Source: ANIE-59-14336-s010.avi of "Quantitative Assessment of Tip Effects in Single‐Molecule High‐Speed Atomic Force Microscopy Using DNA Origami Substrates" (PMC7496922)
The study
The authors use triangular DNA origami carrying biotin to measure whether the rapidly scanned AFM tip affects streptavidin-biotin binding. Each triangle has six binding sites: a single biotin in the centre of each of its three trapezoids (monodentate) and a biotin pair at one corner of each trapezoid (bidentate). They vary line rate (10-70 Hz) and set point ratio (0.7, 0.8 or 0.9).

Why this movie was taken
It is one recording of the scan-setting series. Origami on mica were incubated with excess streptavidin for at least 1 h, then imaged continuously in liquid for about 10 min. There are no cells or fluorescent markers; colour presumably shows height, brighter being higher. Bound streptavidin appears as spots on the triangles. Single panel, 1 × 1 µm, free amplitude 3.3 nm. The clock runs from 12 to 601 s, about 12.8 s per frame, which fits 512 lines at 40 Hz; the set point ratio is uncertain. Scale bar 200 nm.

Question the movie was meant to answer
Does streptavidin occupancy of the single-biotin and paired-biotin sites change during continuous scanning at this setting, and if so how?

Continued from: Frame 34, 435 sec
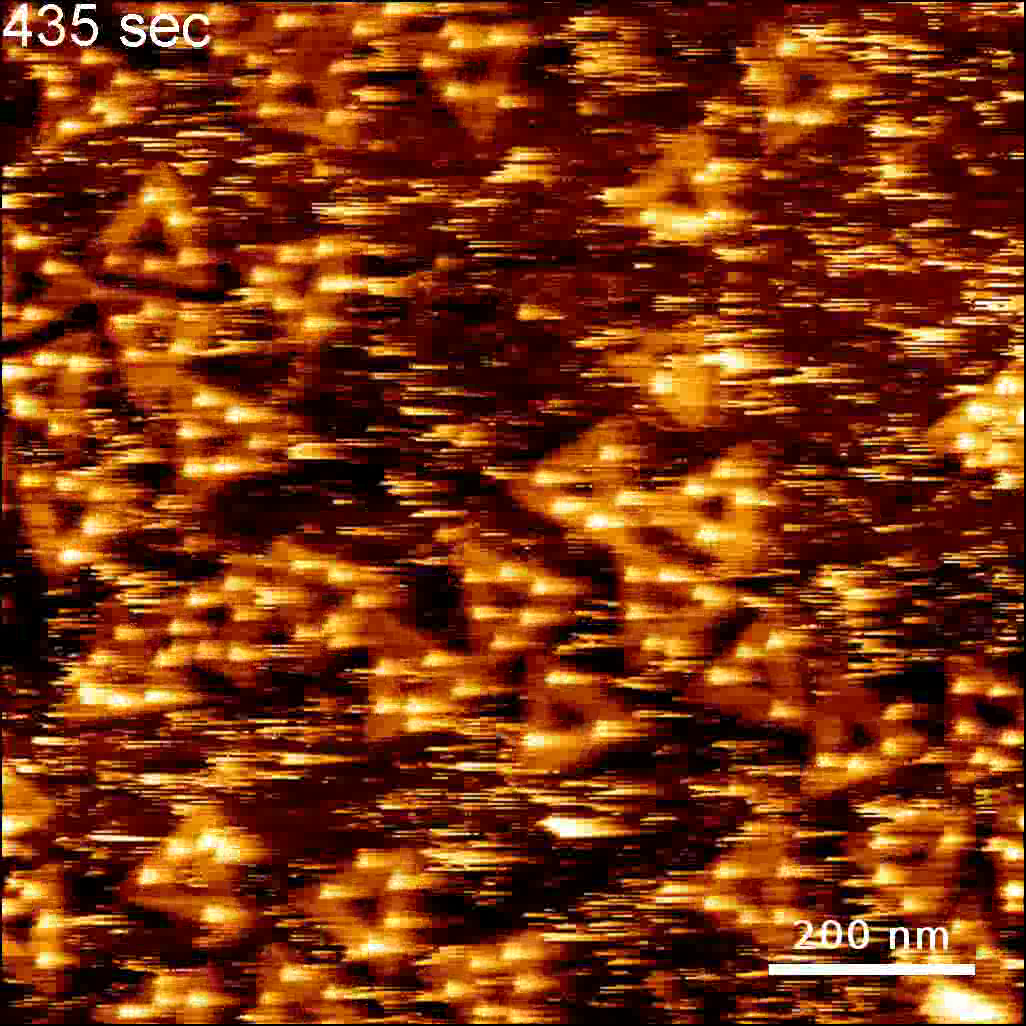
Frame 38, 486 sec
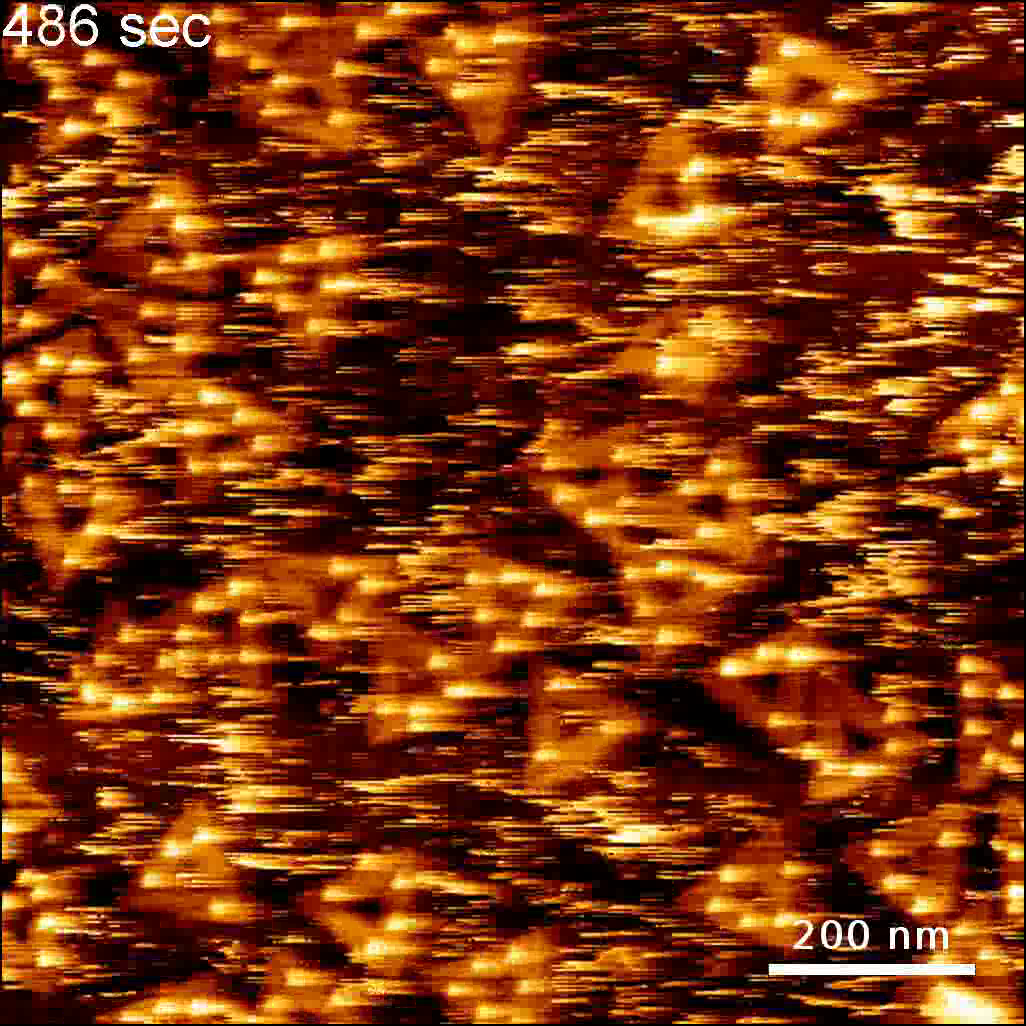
The origami now pack closer together while their streptavidins stay put, so mica contact yields before the biotin anchors. The left member of the central pair turns gradually by about 10° from 448 s, and the triangle below them settles pointing down by about 460 s, forming a crowded trio that still carries its full set of proteins. To its lower right, two neighbours line up edge to edge by 486 s. Tip pushes and diffusion probably bring frames together, where shape fit or helix-end stacking may hold them.

Mobile streptavidin gathers between the upper-right and poorly loaded triangles at 448–460 s and disperses by 473 s. The upper-right triangle's bright lower side outlasts it, so bound protein may contribute there. The poorly loaded triangle rocks again, and its second feature turns streaky, leaving rebinding unproven.

The isolated triangle keeps its three corner proteins, slightly dulled at 486 s as streaking increases across the field. No lasting loss or refilling appears on the clearest triangles here. That quiet contrasts with the frequent exchange before about 370 s; perhaps the tip now tracks more loosely and presses less, since the streaking has grown, but nothing in the movie reports the force.

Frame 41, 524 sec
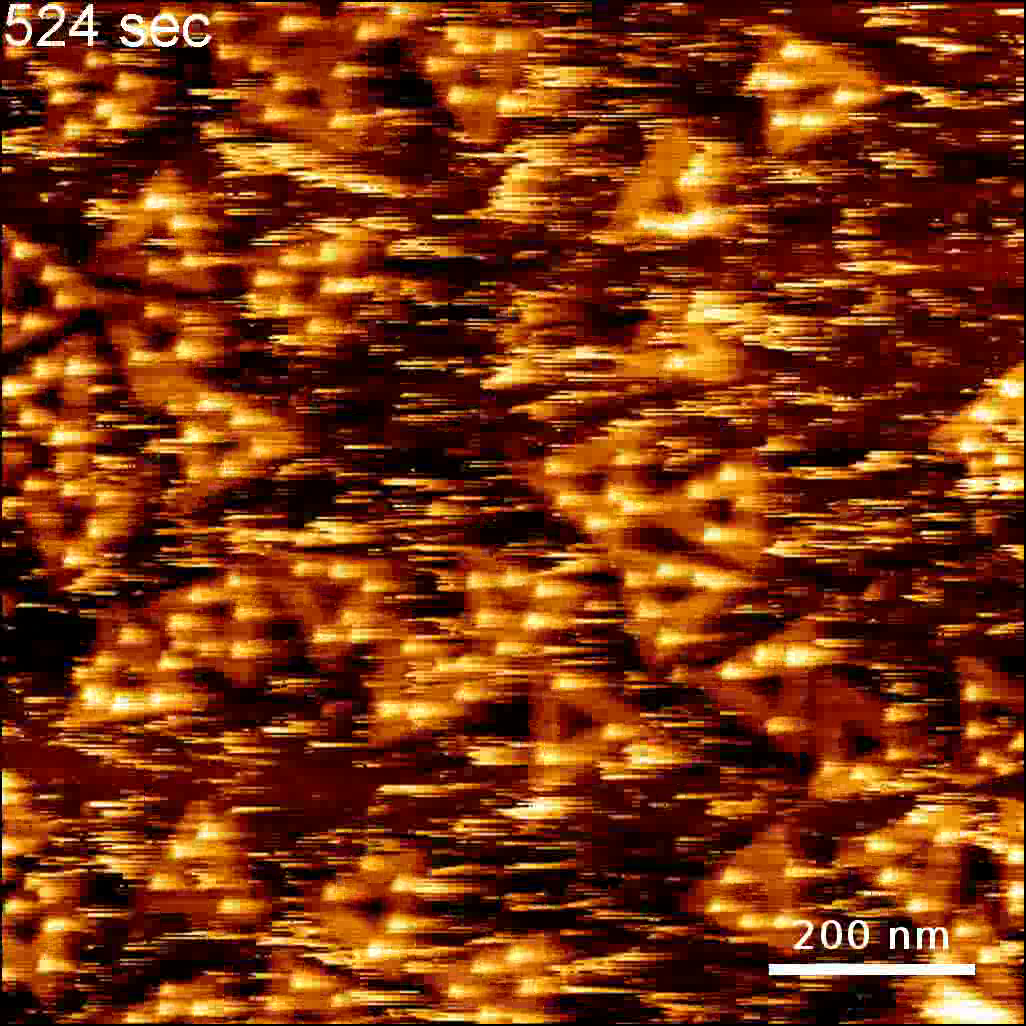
The streptavidins stay bound while the origami rock and regroup. In the central trio, the left member shifts and blurs around 512 s, then again shows about five proteins beside its right neighbour's four. By 524 s a gap separates that pair from the triangle below, so whatever holds these frames together is weak and reversible, which favours crowding over firm helix-end stacking.

The isolated triangle keeps protein at all three corners. The upper one dims at 499 s without reaching the level of a bare site and is clear again by 524 s, so I read this as poor imaging rather than exchange.

The poorly loaded triangle turns to point up by 512–524 s, keeping one clear protein; its second feature is now a streaky patch, more like trapped mobile streptavidin than a rebound molecule. In contrast, the upper-right triangle blurs at 499 s but recovers the same bright lower side, consistent with some bound protein there. The mid-trapezoid position that emptied earlier on the top-edge triangle is still bare after more than 250 s, despite abundant streptavidin nearby, so that biotin may have been lost or blocked. I see no new loss or refilling.

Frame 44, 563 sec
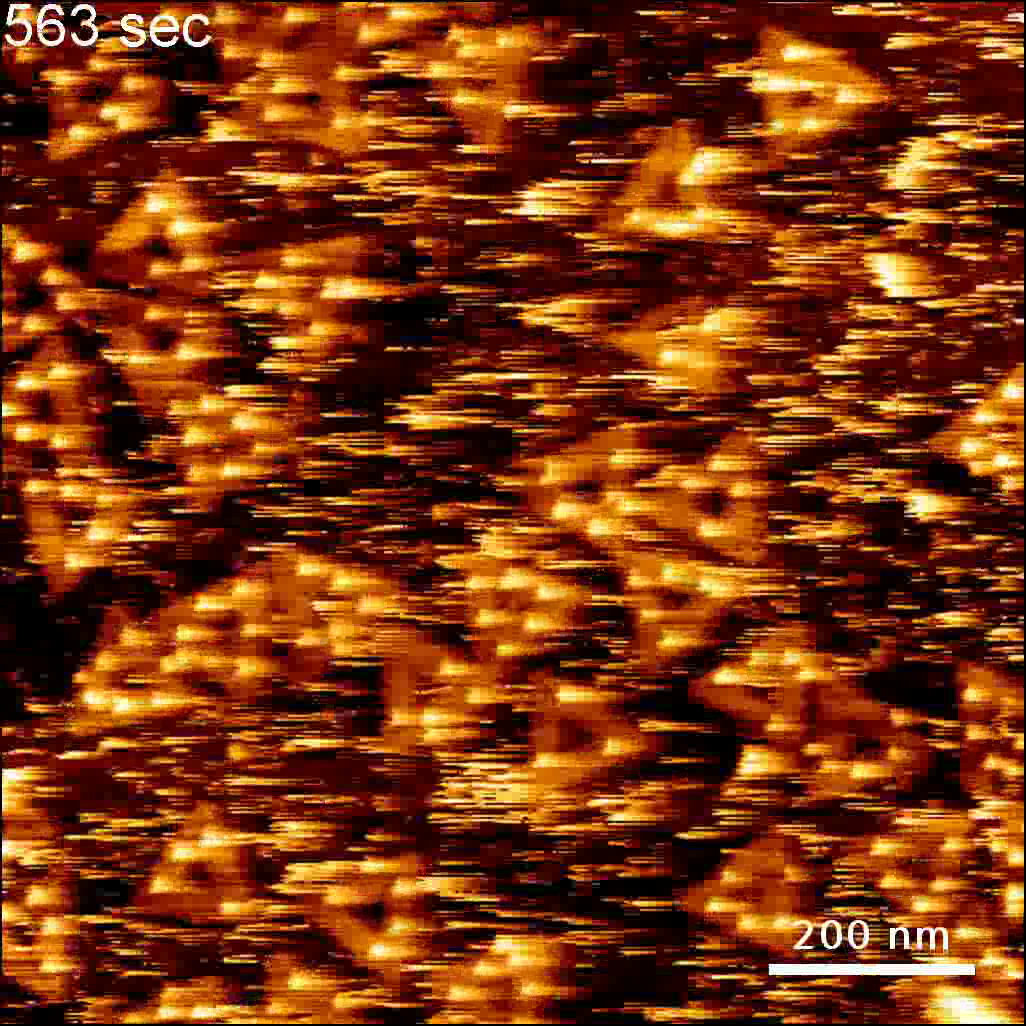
The streptavidins again ride along on their origami while the frames shift, so the DNA-mica contact remains the weaker link. The poorly loaded triangle turns once more, from pointing up at 524 s to pointing left by 563 s. Its far side is now broadly bright, so bound protein cannot be separated from trapped protein there. The central pair keeps about five and four streptavidins, and the pair lined up edge to edge to its lower right stays in contact, outlasting the trio's looser contacts; shape fit or helix-end stacking may help there.

Mobile streptavidin redistributes within single scans. A patch left of the isolated triangle at 550 s is gone by 563 s, when another lies just below that triangle's lower-left side and compact clusters appear near the right edge, possibly swept together by the tip. The isolated triangle's three corner proteins all stay visible, the lower-left one just above the patch. Its single-biotin positions show no compact protein even with this material against the frame, so supply is not what keeps them empty. Neither site type shows loss or refilling in this interval.

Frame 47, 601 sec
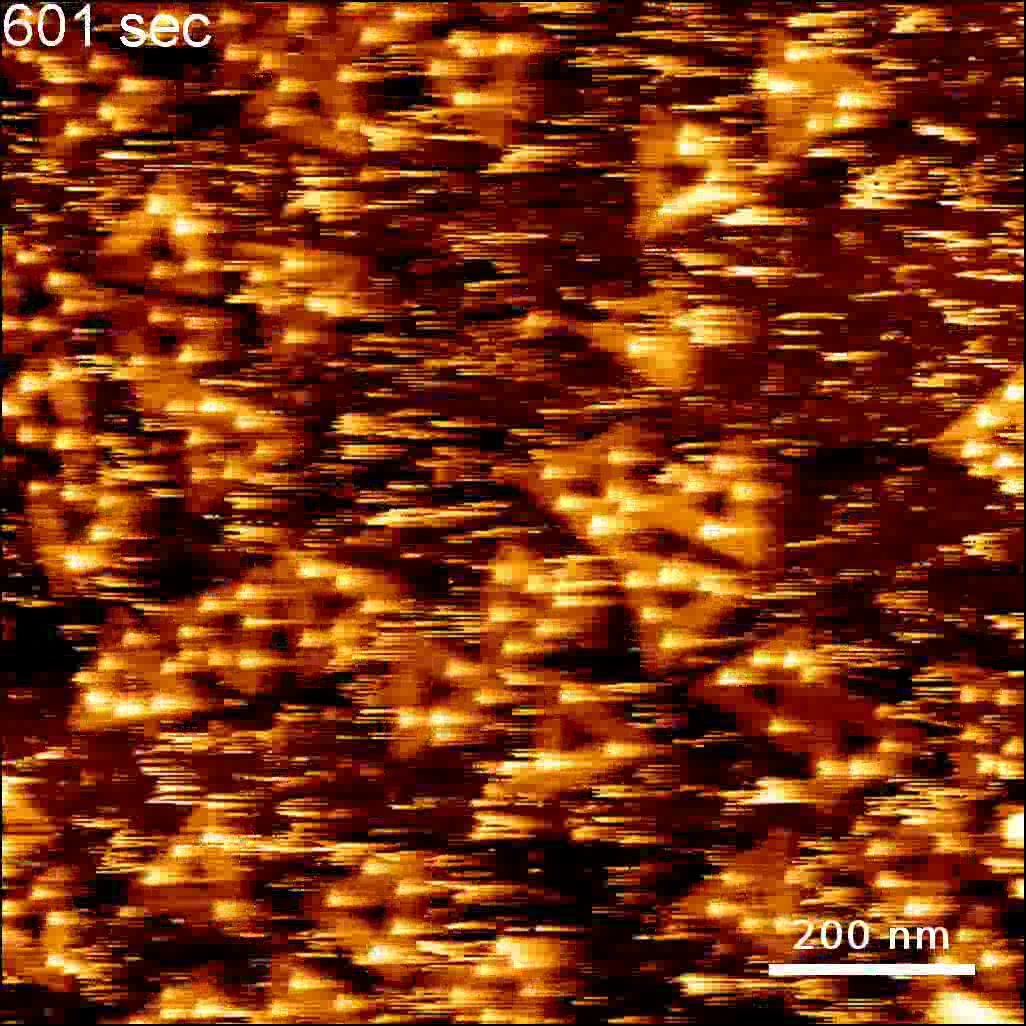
A corner protein leaves near the end, after a quiet stretch of about 200 s. The top-edge triangle loses its lower-left-corner streptavidin between 563 and 576 s, and the site is still bare at 601 s while the protein beside it stays bright. Elsewhere the anchors hold: the central pair shows about five on the left and at least four on the right, and the isolated triangle keeps its three corner proteins.

The origami still slide and turn. The upper-right triangle blurs at 576 s and is sharp again by 601 s, pointing right with its left side bare. Its bright material now lies along the lower-right side, which suggests bound protein carried round with the frame. The poorly loaded triangle swings from pointing left to pointing down by 588 s, again too bright for counting. Loose clusters to the right keep shifting from scan to scan.

On the six best-resolved triangles, occupied sites fall only from 29 to 27 of 36: single-biotin positions from 13 to 12 of 18, corner pairs from 16 to 15 of 18. That near balance hides about 12 losses and 10 refillings, seven and six at single biotins, five and four at pairs. Both site types therefore turn over, and the events are too few to rank them.

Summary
Each DNA origami triangle lies on mica, probably through cation bridges, and presents biotins to tetrameric streptavidin, which can bind through one pocket or two. At 12 s most triangles are already heavily loaded, with up to about six resolved proteins, while loose streptavidin streaks across the mica between them. Two things then happen. DNA-mica contacts yield repeatedly: one of the central pair pivots by 25 s, the upper-left triangle turns around 281 s with six proteins aboard, and the poorly loaded triangle reverses between 320 and 332 s. Meanwhile individual sites lose and regain streptavidin as their neighbours stay sharp. The right member of the central pair loses a mid-trapezoid protein at 76 s, regains it by 115 s, and repeats this at 320–358 s; the isolated triangle's upper corner empties at 89 and 179 s and refills at 128 and 217 s. Bare periods last from one scan to about 115 s, and a few sites never refill. Loose protein gathers and disperses without steady depletion.

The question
Occupancy changes little overall but turns over. On the six clearest triangles, 29 of 36 sites are occupied at 12 s and 27 at 601 s: single biotins 13 then 12 of 18, pairs 16 then 15 of 18. Beneath that are about 12 losses and 10 refillings, seven and six at single biotins, five and four at pairs. Sites were assigned by distance from the triangle's centre, about 30 nm for mid-trapezoid and 40 nm for corner positions. Pairs are fuller, but the loss counts are too close to rank stability. A bulk off-rate near 10⁻⁶ per second (PMC11475364) predicts essentially no losses here, so tip force, weakened sites or both probably speed release. That study also found fluctuating sites under high-speed AFM, fewer with two biotins than with one, and rebinding from excess streptavidin. Without an unscanned control this movie cannot assign the cause to the tip, and one setting cannot show dependence on line rate or set point.

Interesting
1. Most emptied sites refill, so the biotin strand usually survives the loss. The few that stay bare, such as a mid-trapezoid site on the top-edge triangle from 256 s, may have lost the strand or be blocked. I am confident of the refilling, less so of the reason for lasting loss. Fluorescent staple labels or DNA-PAINT after imaging could test it.

2. The isolated triangle fills its three corner pairs but leaves its three single-biotin positions empty from 25 s, except for streaky material late on, despite nearby streptavidin. Missing or blocked biotins could explain this. Its repeatedly emptying upper corner may carry only one working biotin. Confidence is moderate for the site types and low for the causes.

3. Eleven of the twelve losses fall before about 320 s and only one later, while streaking increases. Looser tip tracking with less force might explain this, or the weakest sites may have exchanged first. The numbers are small. Recording the actual set point over time, and pausing the scan, would separate these.

